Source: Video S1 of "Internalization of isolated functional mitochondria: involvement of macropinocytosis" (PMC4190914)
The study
The authors isolate mitochondria from cultured cells, add them to the medium of other cultured cells, and test what becomes of the mitochondria and how the cells are affected.

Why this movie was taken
To follow cells and added mitochondria live during co-incubation. The cells are human uterine endometrial gland-derived mesenchymal cells (EMCs), which carry no fluorescent label. The mitochondria come from EMCs expressing mitochondria-targeted DsRed2 and were isolated by differential centrifugation, so red marks material from the added preparation. 40 µg of mitochondria were added to 100,000 cells in 2 ml of standard medium (20 µg/ml) in a glass-bottom dish at 37°C, 5% CO2. Single panel: phase contrast (grey) merged with red fluorescence. Images were taken every 5 min from the start of co-incubation; the methods say for 6 h, while the printed clock runs from 0:00 to 6:35 (read as h:min). The bar in the frame is unlabelled; the matching still figure gives 100 µm, probably the same here.

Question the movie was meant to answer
How do the added mitochondria and the cells behave over time when kept together?

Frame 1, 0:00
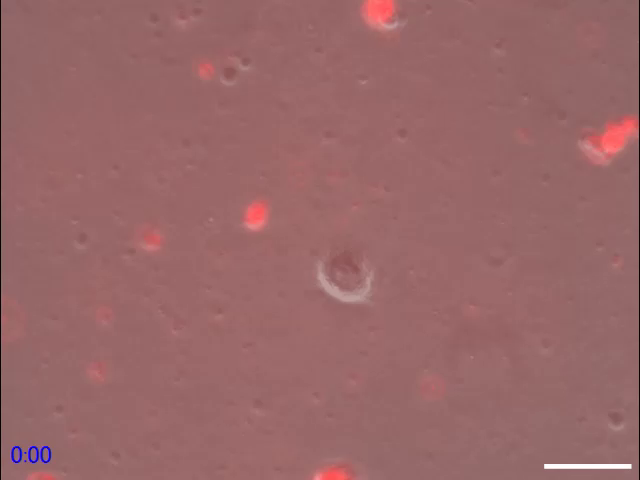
The system pairs living human EMCs with mitochondria removed from other EMCs. Mesenchymal cells normally attach, flatten and crawl using actin-driven protrusions, and they can engulf extracellular material, for instance by macropinocytosis. Their own mitochondria travel on cytoskeletal tracks, whereas isolated ones have no motors or tracks around them and can only drift, settle and stick. The experiment asks whether cells contact, gather or internalise this material. DsRed2 marks the mitochondrial preparation, but it does not report membrane potential or respiration, so a labelled particle need not be a working mitochondrion.

At the start the two parties are separate. The one obvious EMC, near the centre, is compact and rounded with a bright phase halo and no clear protrusions, so it is probably weakly attached and little spread. With its halo it is about 60 µm across on the assumed scale, more than I would expect of a fully detached cell, so it may have begun to flatten or the scale may be too long. It carries no distinct DsRed2 signal. The label sits outside it in scattered bodies, some far larger than a single mitochondrion of about a micrometre, so these are probably aggregates, perhaps with co-purified cell debris. Fainter, blurred ones may lie above the focal plane, still settling. Many small unlabelled particles could be debris or mitochondria whose donors expressed little DsRed2. Nothing yet shows uptake; later overlap will need care, because this view cannot separate mitochondria on a cell from those inside it.

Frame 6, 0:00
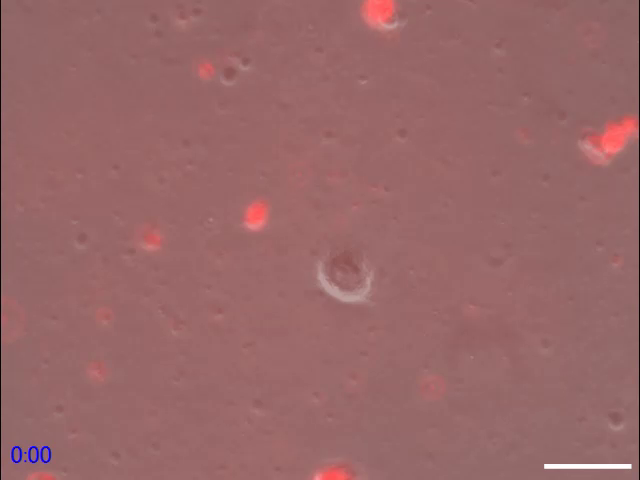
The system has not visibly changed. The EMC keeps its compact, rounded outline with no protrusion, and the DsRed2-labelled bodies stay where they were, none of them touching it. Because the clock still reads 0:00, these frames are probably the same time point held on screen. The stillness therefore doesn't show that the cell is inactive or that the mitochondrial material has already stuck to the dish. Freely suspended particles of this size would be expected to jiggle and drift within seconds, so a real interval should reveal which ones are still loose.

This remains the baseline, with the cell unspread and the label outside it. Any later contact could come from particles settling onto the cell or from the cell spreading and crawling to them, and the order of those movements will help tell the two apart.

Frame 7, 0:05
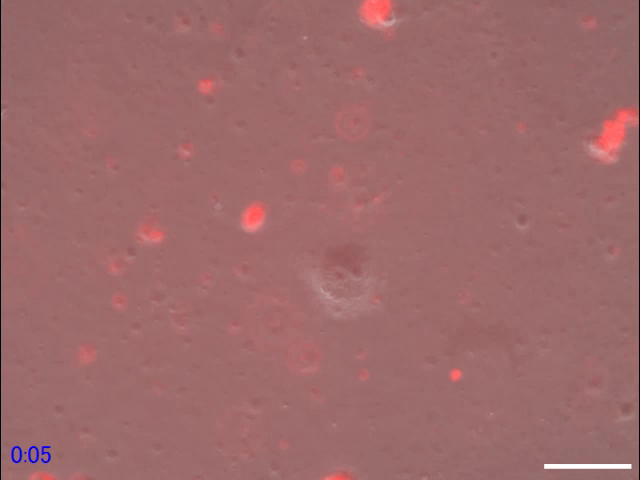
The EMC is starting to spread. Its compact outline, with one sharp halo, has become a wider, granular margin fanning out mainly to one side. Adhesion followed by actin pushing out a thin sheet could do this within five minutes. A focus shift is an unlikely cause, because the cell's halo lost almost half its contrast while the bright rim of a large aggregate kept all of its own.

Meanwhile the added preparation is sorting by size. The large DsRed2 aggregates barely move, so they have probably reached the dish, although one beside the field edge has changed shape, suggesting loosely bound material. Many smaller bodies have been replaced or displaced, confirming that they were still loose, and several blurred rings look like material above the focal plane. Settling speed rises steeply with size, so single mitochondria should keep arriving for hours.

One small labelled body now lies at the EMC's margin. It was probably carried there by drift or settling, and nothing yet shows that it is bound or taken up.

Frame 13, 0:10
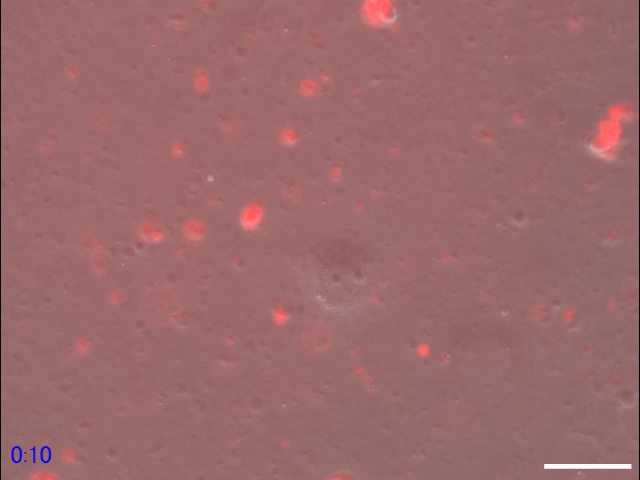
The EMC is still flattening onto the dish. Its halo has faded further and its fan-shaped margin is lower in contrast, with granules and vesicle-like bodies now visible within it. A thinner cell delays light less, so this fits spreading and supports the earlier reading, and the neighbouring aggregate's rim again keeps its contrast, which argues against a focus change. The cell has hardly moved, so it is not yet crawling toward the label.

The mitochondrial preparation keeps arriving from above. Several compact DsRed2 bodies now lie in focus where there were none, one some tens of micrometres from the EMC, while two of the blurred rings have gone, as expected if loose material is sinking and drifting. The largest aggregates and several small bodies stay put, so some small material has probably stuck to the dish too.

The labelled body at the EMC's margin has also stayed, while others moved. This suggests that it is attached, though to cell or dish is unclear, and uptake isn't shown.

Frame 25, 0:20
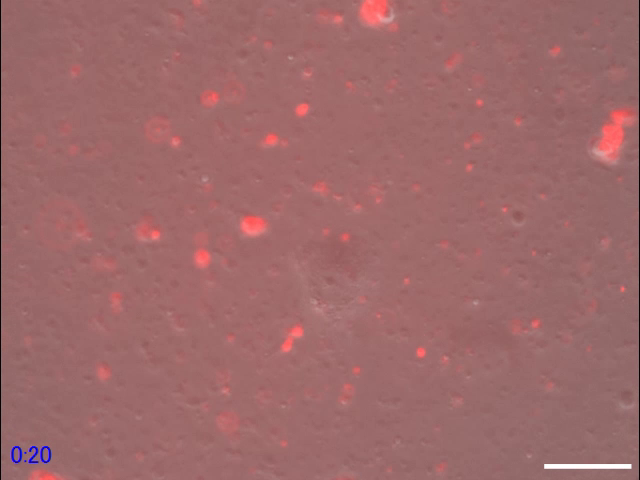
Mitochondrial material is still raining down and clumping, while the EMC lies flattened where it was. Its margin is now a low-contrast granular fan with no clear leading edge or travel. Most of the loss of halo came earlier, so the cell's thinning is slowing.

More small DsRed2 bodies are now sharp, and several blurred ones have sharpened, as expected for sinking material. Two bodies beside the EMC came into focus and then drew together until nearly touching. The cell doesn't reach them, so chance contact and sticky outer membranes or debris probably explain the pairing. Reaching focus doesn't mean sticking: one sharpened body then shifted roughly 30 µm, and the large oval one turned in place, while the biggest aggregates held still.

New labelled bodies lie at the EMC's upper edge, probably delivered by settling. The earlier margin body is now faint and possibly displaced inward, so my suggestion that it was attached is weaker. Neither observation demonstrates uptake.

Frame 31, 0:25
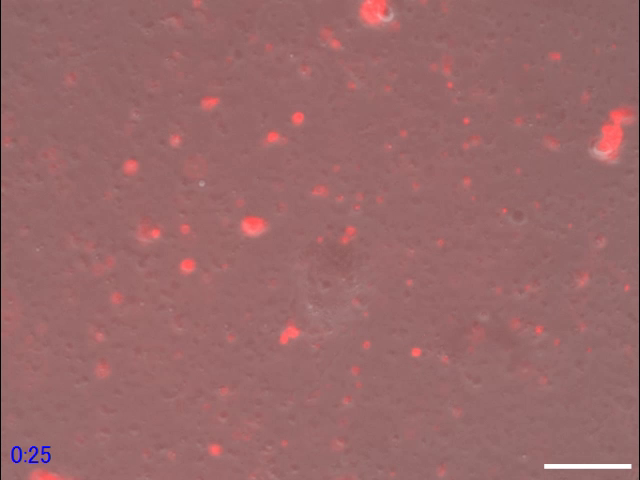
The added mitochondrial material is still settling and consolidating into clumps, with no sign that the EMC directs it. The two DsRed2 bodies that had drawn together beside the cell are now one compact mass. They probably adhered; true mitochondrial fusion would need membrane machinery and cannot be inferred at this scale. Elsewhere, several blurred rings are gone and sharp bodies lie nearby, as expected for sinking aggregates, though identities across five minutes are uncertain. A large body away from the cell shifted by roughly 20 µm, probably carried by slow currents, while the biggest aggregates stayed anchored.

At the EMC's upper edge, two small labelled bodies now touch where one was distinct. Passive arrival could explain this, and neither body is clearly inside.

The EMC stays in place, but its margin is now so faint that I can't trace it. That could mean a thinner cell or a focus change, so continued spreading remains unconfirmed.

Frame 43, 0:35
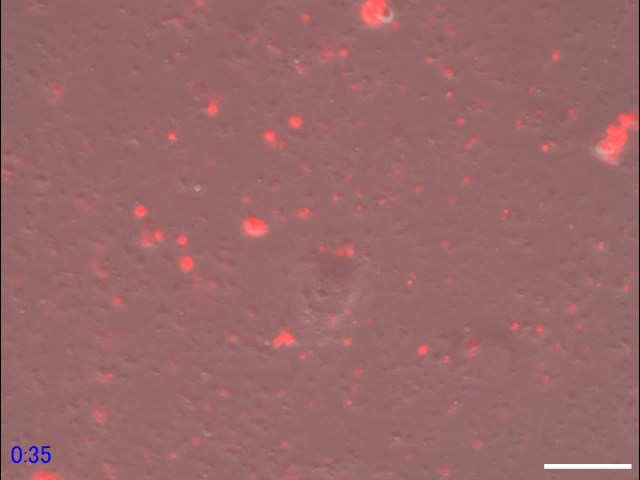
The EMC may be pulling in or shifting its upper side, with labelled material moving alongside. In two similar steps, the darker upper part of the cell and three small DsRed2 bodies along its edge moved roughly 10-20 µm toward the cell's granular end, which stayed nearly in place. The bodies are probably stuck to the cell surface and carried by actomyosin-driven retraction. Drift remains possible, because one loose body beyond that edge moved partly the same way and another, farther off, moved about 50 µm, while the large oval aggregate stayed put.

The granular end regained a brighter curved border, which weakens my reading of steady spreading; the cell may instead be contracting and reshaping, although focus could add contrast.

A faint, blurred labelled body overlaps the granular part, but it could lie above the cell, so uptake remains undemonstrated. Material keeps settling, and the clump beside the cell changed shape without dispersing, consistent with loose but adhesive contacts.

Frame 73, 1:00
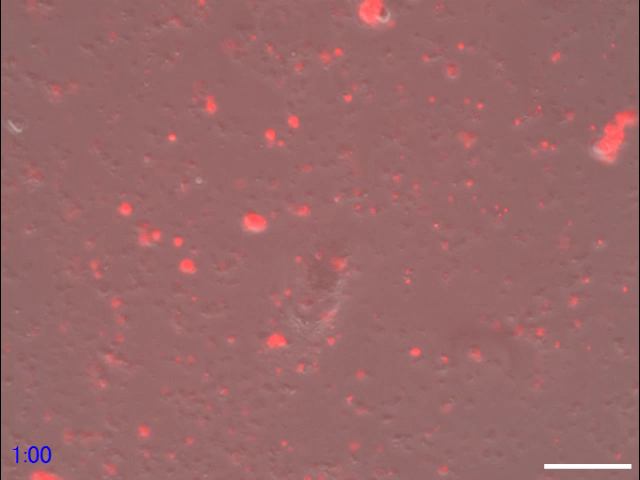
The EMC now seems to be holding labelled material and drawing in its margins. The blurred DsRed2 body over its granular end stayed with the cell for about 25 minutes and became a streak along the curved border by 0:45. This weakens my suggestion that it merely floated above. It is probably stuck to the membrane or a fold, though a particle just engulfed would look much the same.

At the cell's upper edge, the row of labelled bodies persisted until 0:45. The right-hand ones then drew together into a single patch, which moved roughly 15 µm toward the granular end by 1:00. Over the same interval several small bodies lying just outside the curved border moved about 15-25 µm in to it, while bodies stuck to the dish nearby shifted only a few micrometres. This inward movement from two sides favours contraction or cortical actomyosin flow over drift, although the sheet linking these bodies to the cell can't be seen.

The cell body has not crawled: the clump beside it shifted only about 7 µm, little more than the dish-fixed bodies did. That clump became more compact, and small labelled bodies appeared beside the cell's other margin, so passive delivery continues. Internalisation is still unproven.

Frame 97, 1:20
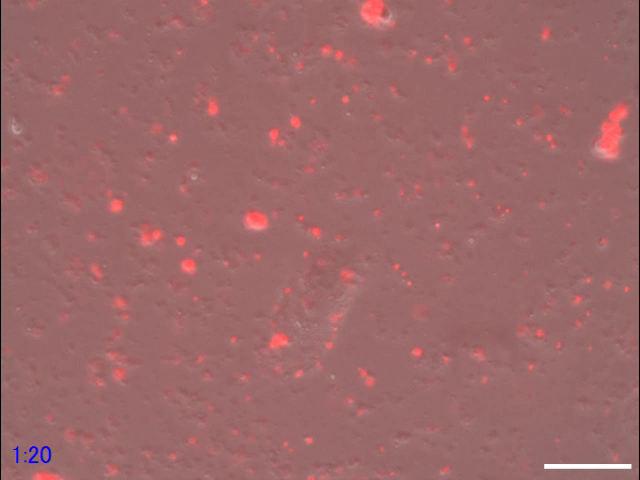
The EMC is probably flattening and widening again, so the contraction I suggested at 0:35 now looks temporary. Its dense upper part has faded, the bright curved border has broken into scattered granules, and a faint margin now reaches farther out on the upper side. The change builds over several images, which favours spreading by adhesion and actin-driven protrusion, although focus may still contribute.

The DsRed2-labelled bodies fit this reading. The streak shifted outward by several micrometres with the far border, while small bodies along the opposite margin hardly moved. The patch at the upper edge moved roughly 15 µm but persisted, so it is probably bound to the membrane. Most label near the EMC still follows its outline, suggesting surface attachment or trapping at its edge more than uptake.

Away from the EMC, a labelled body apparently drifted about 70 µm, blurred, then sharpened beside other bodies. Sinking and drift therefore continue to deliver and cluster material.

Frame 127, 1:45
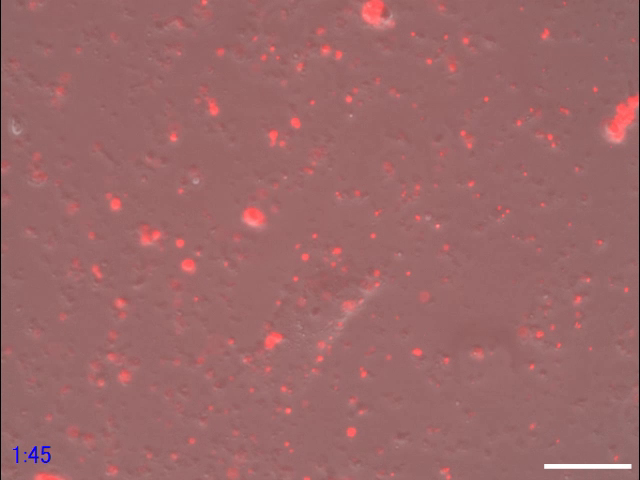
The EMC is now elongating and its flank is probably under tension. Scattered granules along that flank have given way to a smooth, inward-curving bright border that extends farther at both ends, as when actomyosin pulls an edge tight between two adhesions. This is clearer evidence of adhesion than the fading halo was.

The cell is also moving bound label. The DsRed2 patch slid about 35 µm in small, same-direction steps, roughly 1.4 µm/min, mostly along the flank toward its lower end and ending just inside the bright border. The streak broke into small bodies, and those lining the border moved about 20-25 µm the same way. At the upper margin, bodies that had lain on the dish beyond the visible cell moved 20-30 µm in toward it, while the clump beside the cell and dish-fixed bodies barely moved. Such steady, local movement favours cortical actin flow in a thin, unseen sheet, or cell reshaping, over drift. None is shown to be internalised.

The long aggregate at the field edge, anchored until about 1:25, bent and began to slide slowly outward, so something beyond the field may be pulling it. Another labelled body drifted in and slowed below the cell, so passive delivery continues.

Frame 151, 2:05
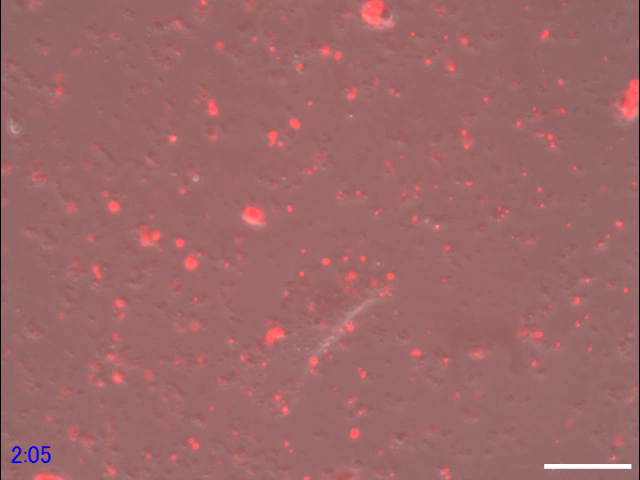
The EMC is now sweeping label in from its upper margin while consolidating a taut flank. At least six bodies in the arc along that margin, some beyond the visible cell, moved together 25-35 µm toward the flank, at about 1.2-1.7 µm/min, whereas bodies stuck to the dish nearby moved a micrometre or two. The dish they left behind is now nearly bare of labelled and unlabelled granules. A thin, unseen sheet drawing back, or rearward actin flow in it, would do this; in 3T3 fibroblasts, surface-bound beads ride such flow at about 2.8 µm/min (PMC5299216).

The inward-curving border has become brighter and more continuous, most clearly by 1:55, then held its place, as expected if a contractile actin bundle were bearing tension between two anchored ends. A thicker edge would also look brighter. With little net travel, this is shape change more than crawling.

The large DsRed2 patch kept sliding along the flank at roughly 1.2 µm/min and now lies at or slightly beyond the bright border, which makes surface attachment likelier than internal transport. The long aggregate at the field edge kept sliding out of view at about 1 µm/min, too slow and steady for a loose drifter, so an unseen neighbouring cell may be pulling it. Nothing here proves internalisation.

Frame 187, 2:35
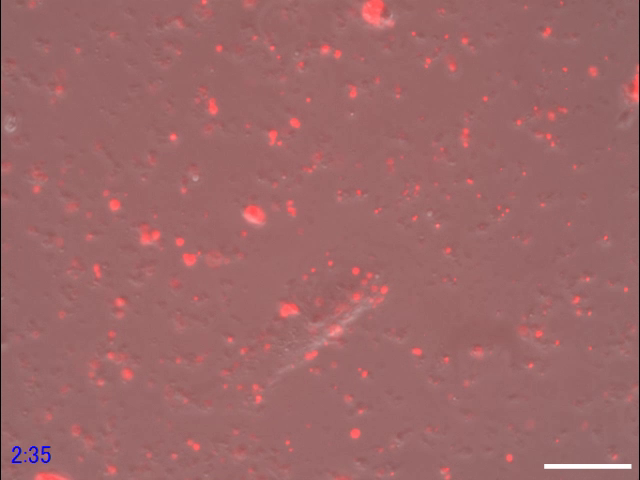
The EMC is still under tension, but its lower anchor has now shifted, so the "two anchored ends" I described were not fixed. The lower end of the taut flank swung sideways by roughly 30 µm, with its cluster of labelled bodies, and the largest step came between 2:25 and 2:30. Such a jump suggests a strained adhesion slipping or releasing and re-forming; the flank became straighter, as expected if it stayed taut.

The cell is also carrying label in two directions. Bodies strung along the upper margin shifted roughly 30 µm toward the upper tip and crowded there. The large clump beside the cell, nearly still until about 2:15, then travelled 30-35 µm alongside the cell toward its upper part, at about 1.6 µm/min. The large oval aggregate nearby stayed put, which argues against drift and suggests that the EMC has now engaged the clump. On the flank, the large patch slid on toward the lower end by about 20 µm, mostly before 2:30. Lying at the border while still moving, it is probably bound to the surface. Internalisation remains unproven.

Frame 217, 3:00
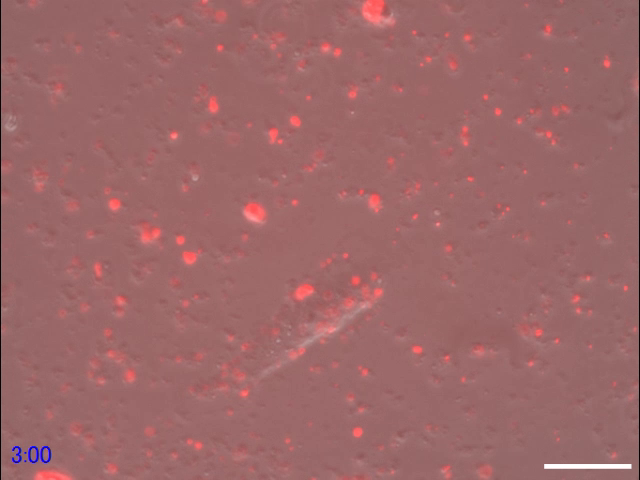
The EMC is tightening, and its two sides are carrying label in opposite directions. Its taut flank has become straighter and more sharply defined, as expected if contractile tension persists. The lower end, after its earlier jump, crept roughly 15 µm farther outward with its labelled body, so that adhesion is probably sliding or being rebuilt farther out. Bodies along the flank shifted the same way, including those near its upper end, which moved about 8-13 µm back from the tip, and the large patch stretched into a streak. The flank is therefore sliding toward its lower end with only slight net lengthening.

On the opposite side, the clump kept moving steadily at about 1.1 µm/min toward the upper tip, and the small bodies along that margin moved similarly. The nearby oval aggregate stayed put, strengthening the case for a mechanical link to the cell. Label just beyond the lower end also moved about 20-25 µm in toward the cell. Cortical flow and reshaping probably drive these movements.

Fainter label has increased over the cell body beside the flank, which could be gathered surface material, label above the cell or early uptake. A large body that appeared on the dish beyond the upper tip late in the interval shows that passive delivery continues.

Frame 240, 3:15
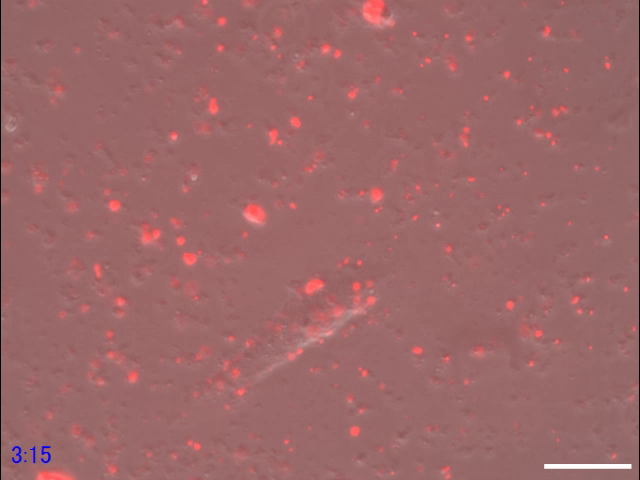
The EMC has stopped elongating and is now drawing in its upper tip. Labelled bodies at that tip slid roughly 13 µm toward the cell body, almost along the cell's axis, in small steps at about 0.9 µm/min. Meanwhile the lower end crept only a few micrometres outward. The taut flank lost its clean edge and became ragged, partly split into strands. This fits an upper adhesion weakening under contraction, allowing the border to slacken or fold, though a slight focus change could roughen it too.

The clump beside the cell continued toward that tip at a similar speed, with small margin bodies, so label is being crowded there from both directions. By contrast, what appears to be one loose body well away from the cell drifted tens of micrometres every five minutes, about ten times faster. The slow, converging movement therefore probably reflects cortical pulling on attached material. Label over the cell body has moved with the flank, but this cannot distinguish bound from internalised mitochondria.

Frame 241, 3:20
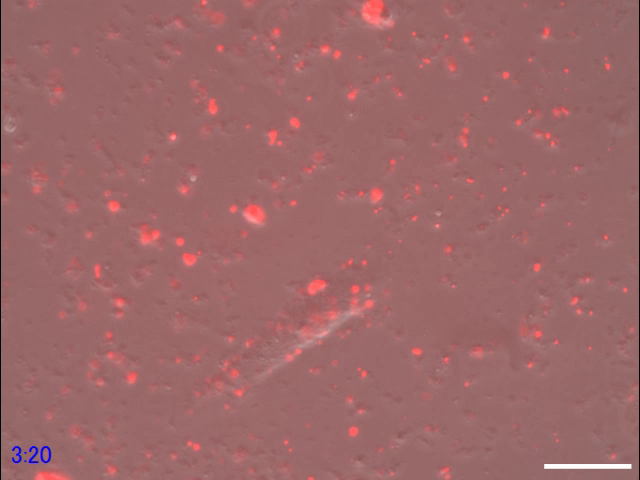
The EMC is still drawing label down from its upper tip, while its lower end holds. Labelled bodies at the tip moved about 4 µm toward the cell body and those over the cell body about 5-7 µm the same way, whereas bodies low on the flank shifted only about 2 µm and the lower end hardly moved. The bound material is therefore being compressed toward the lower half, as actomyosin contraction against the lower adhesion would produce.

The flank has regained a smoother, more continuous edge, so the raggedness at 3:15 was brief and my suggestion of a slackening border is weaker; tension may have been restored, or focus changed.

The clump on the opposite margin crept 3-5 µm the other way, and small bodies ahead of it about 5 µm. These opposed movements still favour cell-driven flow over drift, but don't distinguish surface-bound from internalised mitochondria. Elsewhere, a compact body appeared beside the stationary oval aggregate, and the apparent loose drifter moved about 50 µm, so passive transport continues.

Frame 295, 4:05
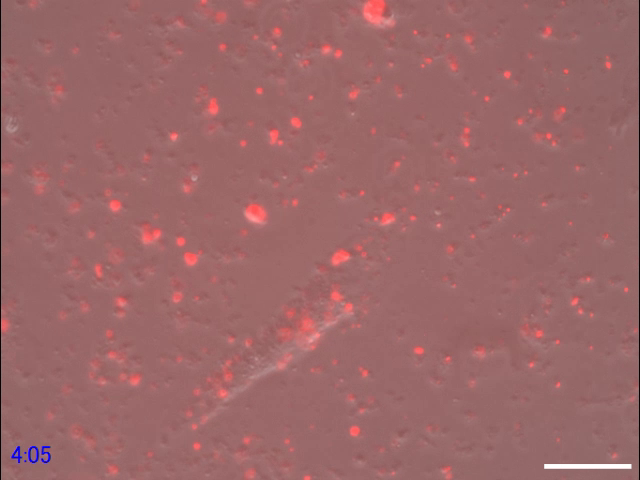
The EMC has resumed elongating, so my statement at 3:15 that it had stopped holds only briefly, and only for its bright flank. Its lower end drew out into a thin, straight process roughly 40 µm long, mostly between 3:40 and 3:55, with labelled bodies at its tip and beside it. The flank's upper end meanwhile kept withdrawing, by about 24 µm, while the margin opposite the flank became a granular band reaching up past the clump. The cell is probably shifting its upper adhesion onto this thin sheet.

The clump travelled another 40 µm or so along that band. A labelled body farther ahead, still until about 3:35, then moved nearly 30 µm toward the cell with increasing speed, while the oval aggregate stayed put. An unseen protrusion probably caught it and hauled it in.

Label over the cell body gathered into a brighter patch from 3:35. Its supply is partly visible: bodies on the upper half of the flank streamed 25-35 µm down toward it, while those low on the flank moved much less. Surface-bound material piling up where flow slows would explain the patch. Endocytic vesicles collecting inside could also contribute, so uptake is plausible but unproven.

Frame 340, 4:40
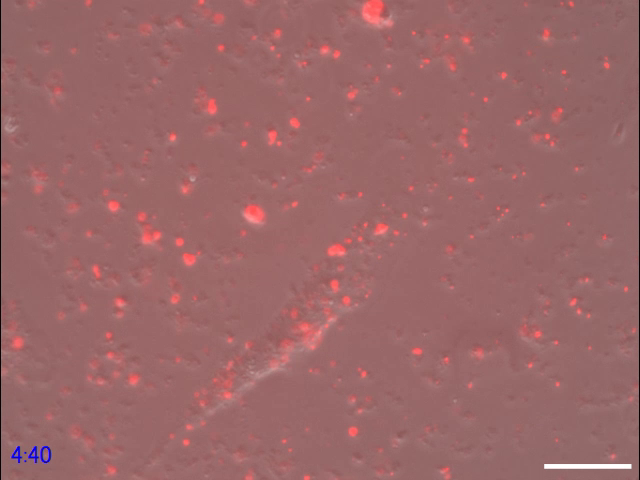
The EMC is still elongating, but its upper end has changed from withdrawing to extending. Label near the flank's upper end and over the upper cell body has reversed course and moved roughly 7-20 µm outward, toward the clump, and the flank's once nearly straight border became bent and less sharp there. The cell has probably shifted load from that border onto the broad, granular upper sheet, so the adhesion shift I proposed at 4:05 gains support. At the opposite end, a faint, thin process now reaches beyond the former tip, with labelled bodies beside it, so the cell is stretching both ways.

At the upper sheet, label converges. The clump moved only about 10 µm outward, far slower than before, while the farther body came roughly 12 µm inward, mostly before 4:35, and small bodies on the dish beyond the sheet came in by 10-24 µm. The oval aggregate stayed put, which fits linkage to the cell rather than drift. Small bodies now line the sheet between clump and farther body.

The label patch over the cell body persists and shifted about 12 µm sideways, onto the flank. Retained surface material or uptake could explain that.

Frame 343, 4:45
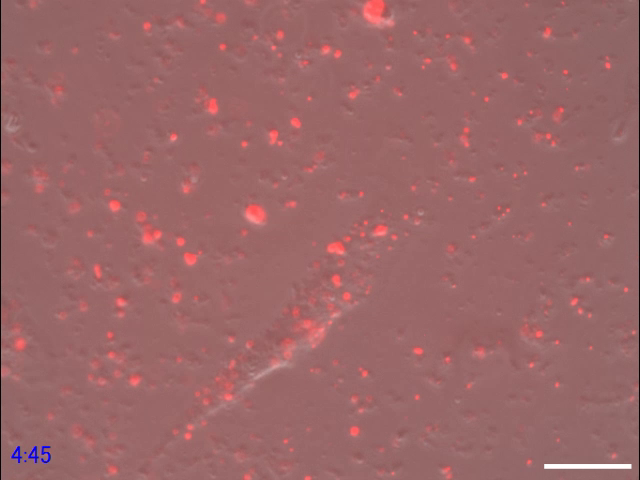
The EMC is shifting its upper half, with its label, toward the upper sheet. In this one interval the two bodies near the flank's upper end and the label over the cell body, including the patch, all moved about 4-6 µm outward, roughly 1 µm/min, while bodies stuck to the dish moved a micrometre or less. Label low on the flank hardly moved, so the cell is stretching between the two. Actomyosin drawing the body toward a new adhesion under the sheet would produce this.

At the sheet, the clump moved about 3 µm outward and the farther body about 3-4 µm inward, and small bodies beyond it came in by about 6 µm. The oval aggregate stayed put, so this convergence still favours linkage to the cell.

Beside the thin lower process, two DsRed2 bodies moved about 5-7 µm toward the cell body, and the process is harder to trace beyond them. Either the process is starting to retract or rearward cortical flow is carrying bound material along it; one interval can't decide.

The lower flank shows a sharper, brighter segment, consistent with continued tension or a thicker edge. Label travelling with the cell body may be on its surface or inside it.

